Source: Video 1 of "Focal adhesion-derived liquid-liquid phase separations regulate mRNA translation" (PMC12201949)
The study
The authors express fluorescently tagged p130Cas, an adapter protein of integrin-based focal adhesions (the sites where cells attach to the matrix) that contains long disordered regions, and follow its location and dynamics in living cells. They also examine what it associates with and whether it has a role in protein synthesis.

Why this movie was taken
It is part of the basic description of how p130Cas behaves in live cells. An NIH3T3 mouse fibroblast, transiently transfected with EGFP-p130Cas and freshly plated on a fibronectin-coated glass-bottom dish, is filmed with no drug treatment mentioned. There is one panel and one channel. The colours appear to be the intensity code used in the paper's figure: black/blue is low EGFP-p130Cas signal, yellow/white is high. Focal adhesions are among the structures p130Cas labels. The paper describes spinning disk confocal imaging. Frames are 30 s apart; the printed clock runs from 0.0 to 133.0 min. Scale bar 10 µm.

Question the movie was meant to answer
Where is p130Cas in the living cell, and does its distribution change over time?

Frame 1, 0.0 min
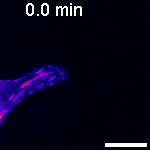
The fibroblast has pushed a lobe about 5 µm wide out of its body and is holding it to the fibronectin through integrin adhesions, which EGFP-p130Cas marks as streaks and spots above a dimmer cytosolic pool. In fibroblasts generally, actin polymerisation drives the front forward, small nascent adhesions form just behind it, and those that bear actomyosin tension lengthen along the pull while others dissolve within minutes. p130Cas docks at these sites through its SH3 domain, which binds partners such as FAK, and its C-terminal CCH domain (PMC5390273). Its substrate domain, once stretched and phosphorylated by Src-family kinases, recruits Crk and promotes Rac activity and protrusion.

Here the strongest p130Cas signal lies in streaks along the lobe's long axis, one run reaching roughly 7 µm and made of several adhesions in line, as expected if tension runs toward the cell body. Fainter dots sit near the rounded tip and along the lower margin, probably younger adhesions, and another strong patch marks the edge of the cell body. The diffuse signal is the pool from which adhesions can draw p130Cas. One frame cannot say whether the lobe is advancing or retracting. The movie will test whether p130Cas stays at adhesions as they turn over, or also gathers elsewhere.

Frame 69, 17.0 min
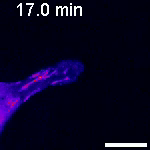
The fibroblast is extending the lobe, and p130Cas shows that old adhesions hold the substrate while the front moves past them. The tip crept forward about 2 µm in the first 14 min, then surged about 2.5 µm in the last 3 min, a pace typical of actin-driven protrusion. The new rounded tip carries mostly dim, diffuse p130Cas, so membrane and cytosol got there before adhesions large enough to resolve. A brief Rac-driven burst of branched actin is one likely cause, but neither is labelled here.

The long central run stays nearly fixed as the tip advances, as expected of matrix-anchored adhesions, although its rear end has weakened. Along the lower margin, a streak assembled from about 8 min and now ends near where the front stood before the surge, probably a young adhesion lengthening under tension. The strong patch at the cell-body edge has faded while diffuse signal there rose, suggesting adhesion disassembly, though the cell thickening or shifting in focus could contribute.

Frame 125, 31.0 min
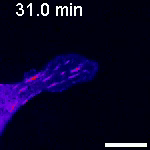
The fibroblast is converting its recent surge into anchored territory, building adhesions where the tip carried only diffuse p130Cas. A hazy p130Cas patch near the 17 min tip condensed into a streak by about 21.5 min, then strengthened and is now a strong adhesion several micrometres behind the front. This supports the order membrane first, resolvable adhesions minutes later. More short streaks have appeared around it, nearly all aligned with the lobe, probably along contractile actin bundles.

The tip moved on by only about 3.5 µm in 14 min, but the lobe broadened to roughly 8 µm as its flanks spread. The lower-margin streak now lies inside the lobe and has slid rearward by about 1 µm, as expected if actomyosin pulls on a yielding anchor.

The long central run broke up, its rear half fading mostly between 17 and 22 min while its front half held its p130Cas, leaving one strong streak and scattered remnants. p130Cas signal thus leaves older adhesions while new ones gain it, although whether the same molecules are reused cannot be seen.

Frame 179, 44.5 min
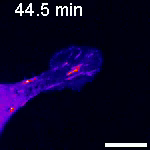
The fibroblast is now spreading sideways more than forward while reinforcing a few anchors. The tip gained only about 1.5 µm, but the upper flank moved out by about 2 µm or more. Dim membrane and cytosol occupied that flank by 37.5 min, before p130Cas streaks resolved there from about 40 min, repeating the earlier order. These new streaks are steeper than the lobe axis and point toward the flank, so tension probably fans out with the spreading edge.

The adhesion that formed after the surge stayed almost in place, enlarging to about 4 µm with more p130Cas, as expected of a loaded, maturing anchor. Below it, a fine p130Cas track extended toward the front. Behind, several small streaks faded and the neck narrowed, its marginal adhesion shifting about 1.5 µm toward the cell body, consistent with contraction there.

At 44–44.5 min, p130Cas concentrated abruptly into a compact spot on each of two older adhesions, one at the cell-body edge and one on the neck's marginal streak, both far brighter than the streaks that carry them. Fine detail in the lobe did not sharpen at the same time, so refocusing alone is unlikely; local recruitment or condensation fits better. p130Cas and FAK do phase-separate in vitro (PMC8791637), but nothing here tests that.

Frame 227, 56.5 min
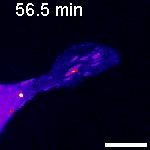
The fibroblast's first compact p130Cas bodies leave the adhesions they appeared on. The one at the cell-body edge was off its adhesion by 46 min and at the edge of view within another minute. The neck's, about 1 µm across, slid outward along the marginal streak until 48.5 min, then back and inward, and was clear of it by about 51 min. Both adhesions remained as dimmer streaks. Matrix-anchored adhesions do not wander like this. A condensate would fit p130Cas's disordered regions, but a vesicle or an overexpression aggregate is also possible.

Meanwhile the lobe resumed forward extension: the tip crept about 2 µm in 10 min, then gained about another 2 µm after 54.5 min, again led by dim, diffuse p130Cas. A new adhesion preceded this burst. It appeared near the front by 48.5 min and lengthened along the lobe axis after 53 min, so the front probably had fresh traction to push against. From 51.5 to 52.5 min it carried a tiny, much brighter spot that vanished within 30 s, perhaps a body that failed to persist. The large older anchor held position, the fine lower track broke into patches, and the upper rear flank drew in, so the lobe is repolarising along its axis.

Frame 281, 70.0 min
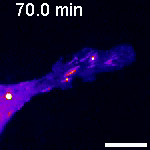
The fibroblast's lobe adhesions now also concentrate p130Cas into compact, round bodies. Between 61 and 62 min, three small bright spots appeared almost together: at the outer end of the upper front adhesion, on the streak just below it, and on the short streak beside the large anchor. Their near-synchrony hints at a shared trigger, though a slight focus change could add to it. The second faded by 64 min while its streak remained. The front one stayed in its adhesion cluster, sliding about 1 µm rearward after 67.5 min, while the surrounding streaks dimmed, so it may be drawing p130Cas from them. The third wandered to and fro, reaching the large anchor before moving rearward again, unlike a fixed matrix attachment. Condensation seeded by locally crowded p130Cas fits this, but a vesicle or a podosome-like structure is not excluded. A cell-body object wandered several micrometres and looks larger and brighter, suggesting growth, though display saturation could exaggerate it.

Meanwhile, two streaks assembled near the front by 63 min, before the tip sped up; most of its nearly 4 µm advance came afterwards, again suggesting new traction helps. The flanks drew in raggedly between adhesions from about 67 min, probably under contraction.

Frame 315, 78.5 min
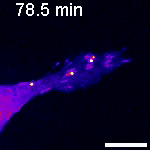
The fibroblast's compact p130Cas bodies now separate into anchored and mobile ones. The body beside the large anchor left its streak and apparently travelled about 8 µm rearward through the neck, fastest at about 3 µm/min between 72.5 and 74 min, with outward reversals. The larger one moved deeper into the cell and out of view. Such runs suggest transport or cytoplasmic flow rather than matrix attachment. On the large anchor, two bright spots about 1 µm apart, one midway along and one at the outer end, were present by 73 min. At 74 min the outer one was gone and a single growing body sat midway, which could be merging or growth of one at the other's expense. The front body stayed put after 71.5 min and gained a small neighbour, but nearby streaks strengthened too, which weakens my idea that it drains them.

Meanwhile the tip stalled and failed. Small adhesions formed at its edge by 74 min, then the membrane between them withdrew about 3 µm, leaving p130Cas-marked points, probably on retraction fibres. The upper rear flank also retracted while the lower flank spread, so protrusion has shifted sideways.

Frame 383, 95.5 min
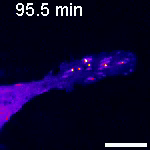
The fibroblast has rescued its failed tip, advancing again over adhesions that survived the retraction. By 81 min membrane had refilled the gap between the p130Cas-marked points, and after 84 min the front slowed. The outermost adhesion persisted as a streak, ending well behind the new edge and less than 1 µm rearward of its start, so it probably supplied ready traction. Another adhesion strengthened along the lower flank, while the rear flank there retracted raggedly.

The front body left its adhesion cluster after 82.5 min and moved about 3.5 µm rearward by 87 min, settling beside the large anchor's body. My anchored and mobile classes are therefore better read as states that one body can switch between. New bodies appeared in the cluster by 83 min and, by 90.5 min, on a streak nearer the tip, consistent with local condensation on adhesions. The neck body drifted outward until 87 min, then ran about 7 µm inward between 89.5 and 92.5 min, most of it within 30 s, and wandered on through the cell body to the edge of view by 95 min. So fast a run fits transport or flow better than diffusion of so large a body.

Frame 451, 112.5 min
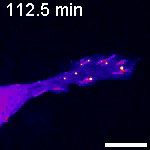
The fibroblast's front adhesion fed a growing p130Cas body, then survived its departure. A spot on the near-tip streak from about 97.5 min grew until about 105 min and held that brightness, near the display limit, then shifted about 1.3 µm sideways to neighbouring adhesions between 110.5 and 112.5 min, leaving the streak behind. Another body formed on the lower-flank adhesion by 108 min, after that streak had strengthened. Both fit local condensation followed, sometimes, by release.

Several older bodies drifted toward the neck with reversals. Two of them converged between 106.5 and 107.5 min and were replaced by one brighter body carrying roughly their combined signal, which fits fusion, although the smaller had dimmed at contact and could have dissolved. Another left the middle cluster, moved about 2 µm rearward, dimmed and vanished, by dissolution or loss of focus. The body that had run inward re-entered view in the cell body at 96 min, wandered there continuously until about 101.5 min, and left at the edge by about 103 min.

Meanwhile the tip gained over 1 µm by 100 min, tapered, stalled, then withdrew after 109.5 min, leaving a faint p130Cas point beyond its edge. Adhesions strengthened at the lower front and along the lower neck as the upper rear flank smoothed, consistent with contraction between anchors.

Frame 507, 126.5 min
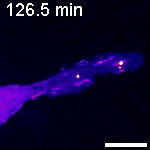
The fibroblast's p130Cas bodies now appear to coalesce repeatedly, the strongest sign yet of liquid-like behaviour. Two neck bodies met at about 114.5 min, briefly stacked, and left one. That body approached the lower-flank body by 119.5 min; the pair formed an elongated doublet at 121–121.5 min, then one round body by 123 min, which moved about 2 µm off its adhesion. At the front, the body that had left the near-tip streak made a back-and-forth excursion of several micrometres at about 118 min, then approached a newer one on the upper adhesion. It touched it by 124 min and the two were replaced by one larger body with roughly their combined signal. Overlap or clustering below the resolution limit remains possible. Another body left the middle adhesion and dimmed over about 7 min while others stayed sharp, which favours dissolution over a general focus change. The adhesions survived these departures.

Meanwhile the tip quickly refilled out to its stranded p130Cas point, then crept. The lower front drew in as the rear lower flank spread, again shifting protrusion between anchored regions.

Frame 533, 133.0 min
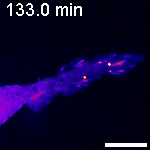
The fibroblast redirects protrusion to its neck while its p130Cas bodies keep exchanging places with adhesions. From about 129.5 min a new lobe pushed roughly 3 µm sideways beneath the neck adhesion, which barely moved. Diffuse p130Cas again filled the protrusion before new adhesions resolved there. Small streaks just ahead of it faded and that margin drew in, while the distal tip tapered to a point; shifting Rac-driven actin assembly and contraction probably underlie both.

The large front body stayed on its adhesion until about 131 min, then moved nearly 2 µm rearward by 132 min and slightly farther by the end, leaving a strong streak behind. Its smaller neighbour also moved rearward, suggesting shared flow or transport. The larger body now looks smaller, through material loss or focus. The lower-flank body jumped about 2.5 µm rearward and back between 126.5 and 127.5 min, too brief a trip to be sliding on an anchor. It touched its adhesion at 131–132 min, then sat at its edge and looked elongated, consistent with re-wetting, fusion or unresolved neighbours. Bodies can therefore touch down again as well as leave, although lasting reabsorption and condensation itself remain unproven.

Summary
The fibroblast extends a lobe over fibronectin, and integrin adhesions marked by EGFP-p130Cas hold it while the front advances, widens and retracts. The tip ended roughly 18 µm beyond its starting position. Dim membrane and cytosol usually led, as in the surge at 14–17 min, and a resolvable adhesion condensed there by about 21.5 min. Before the extensions at 54.5 and after 63 min, however, new adhesions near the front came first. Actin polymerisation and actomyosin tension probably drive these cycles, but neither is labelled. The tip failed by 78.5 min, refilled by 81 min, withdrew again after 109.5 min and had refilled to its stranded point by about 115 min. A side lobe grew at the neck from about 129.5 min.

Early on, p130Cas was only diffuse or in streaks and spots at adhesions. At 44–44.5 min the first compact bodies appeared, on a neck and a cell-body adhesion, and both had left by 51 min. From about 61.5 min bodies also appeared on lobe adhesions, and some later left, travelled, apparently merged, faded or touched down again.

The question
The movie answers this partly: it shows p130Cas distribution and its changes clearly, but not what the round structures are. p130Cas occupies a diffuse cytosolic pool, elongated adhesions and, from 44 min, compact bodies. At 0.0 min, streaks and diffuse signal dominate. At 44.5 min, new adhesions occupy the enlarged lobe, and compact spots sit on two older adhesions. At 70.0 min, bodies lie at adhesions and in the cell body, and at 112.5 min several occupy the lobe. At 133.0 min, bodies lie beside or on adhesions that persist. Condensates fit this behaviour: p130Cas phase-separates in vitro (PMC8791637), and bodies in two-colour movies from the same study appear to carry paxillin and FAK. Overexpression aggregates or vesicles remain possible. This is part of one transfected cell, in one channel.

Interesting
1. Adhesions may produce and exchange p130Cas bodies. Bodies grew on streaks, departed (44–51 and 98–112.5 min), apparently fused (about 107, 114.5, 121–123 and 124 min) and one touched down again (131–132 min). This could be local condensation and release; another adhesion protein, tensin 1, forms adhesion-derived condensates that act as reversible reservoirs (PMC13396368). I am sure of the departures, fairly sure of fusion, and unsure of condensation. Tests: endogenous tagging, FRAP, fast volumetric imaging, deletion of disordered regions, and membrane and paxillin markers.

2. Bodies were absent for 44 min, then became more numerous: about two bright ones in the lobe at 60–80 min, about six at 100–120 min and about four at the end. Two other movies of the study also show no bodies until roughly 35–50 min. Spreading stage, rising p130Cas level or illumination stress could cause this. Diffuse signal in the cell body rose about 1.7-fold on the display scale in the first hour and then levelled off while bodies still multiplied, so level alone may not explain it. The cause is unknown. Tests: vary time after plating, expression level and light dose, and image fixed, unilluminated cells.

3. Adhesions that survive retraction may guide re-extension. The front refilled to or past stranded p130Cas points by 81 and about 115 min. The sequence is fairly secure, the causal role a guess. Tests: laser-ablate single adhesions, pattern fibronectin, and co-image actin and Rac activity.

